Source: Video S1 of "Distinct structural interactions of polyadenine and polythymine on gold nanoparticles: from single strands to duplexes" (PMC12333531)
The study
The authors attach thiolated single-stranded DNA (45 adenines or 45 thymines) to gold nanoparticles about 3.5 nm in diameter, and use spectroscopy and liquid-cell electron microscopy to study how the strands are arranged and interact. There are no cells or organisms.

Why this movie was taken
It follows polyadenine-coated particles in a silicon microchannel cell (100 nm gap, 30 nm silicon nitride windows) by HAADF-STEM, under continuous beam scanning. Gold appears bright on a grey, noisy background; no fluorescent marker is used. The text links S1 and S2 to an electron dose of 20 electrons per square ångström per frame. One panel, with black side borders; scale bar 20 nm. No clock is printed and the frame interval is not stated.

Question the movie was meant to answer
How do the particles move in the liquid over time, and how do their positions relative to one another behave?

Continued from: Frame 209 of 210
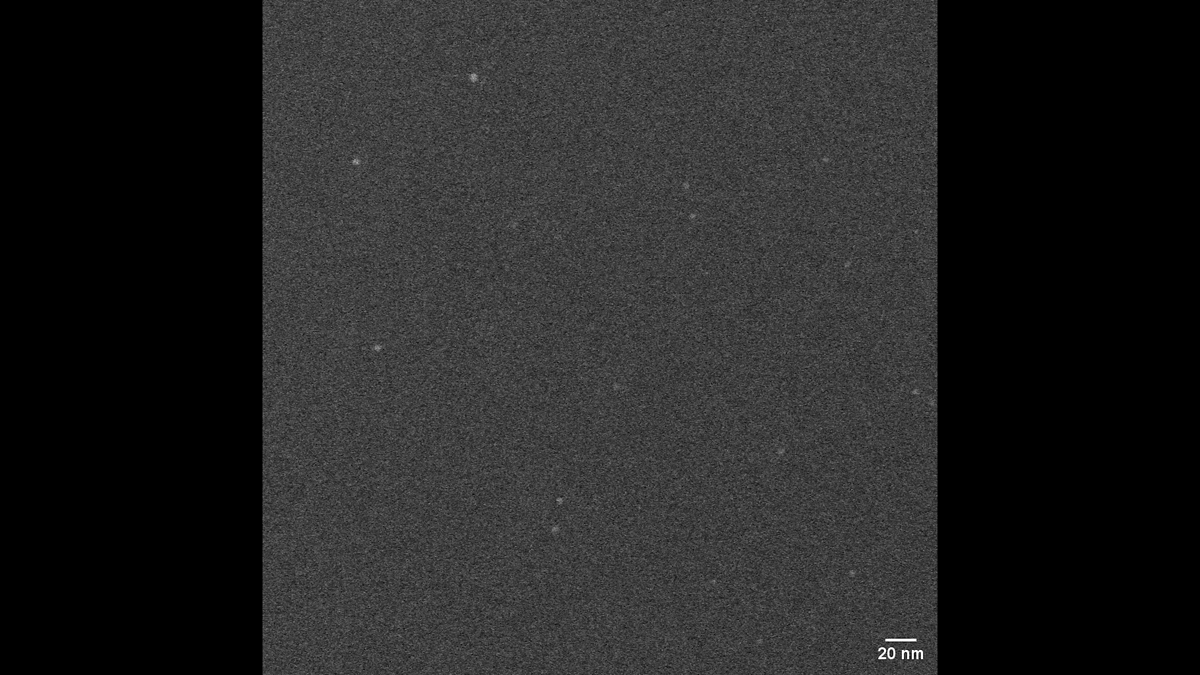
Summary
Each gold core carries a charged corona of polyadenine strands that should set its distance from neighbours and its grip on the windows. Only the gold is visible. No clock is given, so times are frame numbers; every exposure is shown twice. From frames 1 to 53, about 15 or more separate cores stay almost fixed apart from a small shared drift, probably adhering to a window. By frame 79 neighbours shift relative to one another while the grey background begins to brighten. From frame 105 many cores creep gradually, often outward, while others stay put. One pair closes from 18 nm centre to centre to 12.5 nm at frame 131, 9.5 nm at 183 and about 7.5 nm at 207. An edge pair closes from about 14 to below 11 nm before the field edge cuts one partner off. A third pair widens from 20 to 23 nm, then returns to about 21 nm as one core slips past a nearly fixed partner. Two unpaired cores close from nearly 49 to about 40 nm. No cores visibly fuse. At frame 209 the opening positions and background return together, most likely because an opening exposure is shown again, so I do not read it as dispersal.

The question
The movie answers this partly. The particles do not diffuse freely: they hold position (frames 1–53), then some creep slowly and unequally (79–207). Relative positions depend on how far each core travels. In both closing pairs a trailing core moves farther than the one ahead, but two cores nearly 49 nm apart, probably beyond the reach of stacked coronas, close by a similar amount in the same way. Approach is therefore compatible with polyadenine-mediated attraction but not specific to it. Poly-adenine strands have been reported to pair into duplexes on gold under freezing conditions (PMC9022424), so association is possible in principle. DNA is invisible, depth is unknown, and unequal adhesion, flow, beam damage or window deformation could all contribute. No polythymine or lower-dose comparison is shown here.

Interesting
1. The tightening pair still shows about 4 nm between gold surfaces at frame 207. Compressed coronas may resist contact, or a depth difference may hide a wider gap. A companion movie shows the same constellation, apparently later: this pair becomes one unresolved spot, but two bright cores about 100 nm apart also approach to about 40 nm, so that contraction is not pair-specific either. Confidence is high for the projected approach, low for the cause. Tilt-series imaging and shorter or longer strands, with varied salt, would test this.

2. The background rises by almost a fifth from about frame 40 onward, across the whole field, as motion grows and turns mostly outward. The liquid layer may thicken as windows bulge, or deposits may build up; charging and reduced pinning by the beam have been proposed in other liquid cells (PMC8023318). Confidence is high for the rise and its coincidence with creep, low for the mechanism. Dose-rate series, beam-off pauses, thickness measurements and fiducials fixed to each window would separate these.

3. Nearly fixed cores lie among mobile ones, and one pair contains one of each. The two groups may sit on different windows or be held by different numbers of strands. Faint cores lose contrast as the background rises, but most keep most of their gold signal; those that vanish mainly leave the field. Confidence is high for the two behaviours, low for the cause. Through-focal imaging to assign each core to a window would test this.

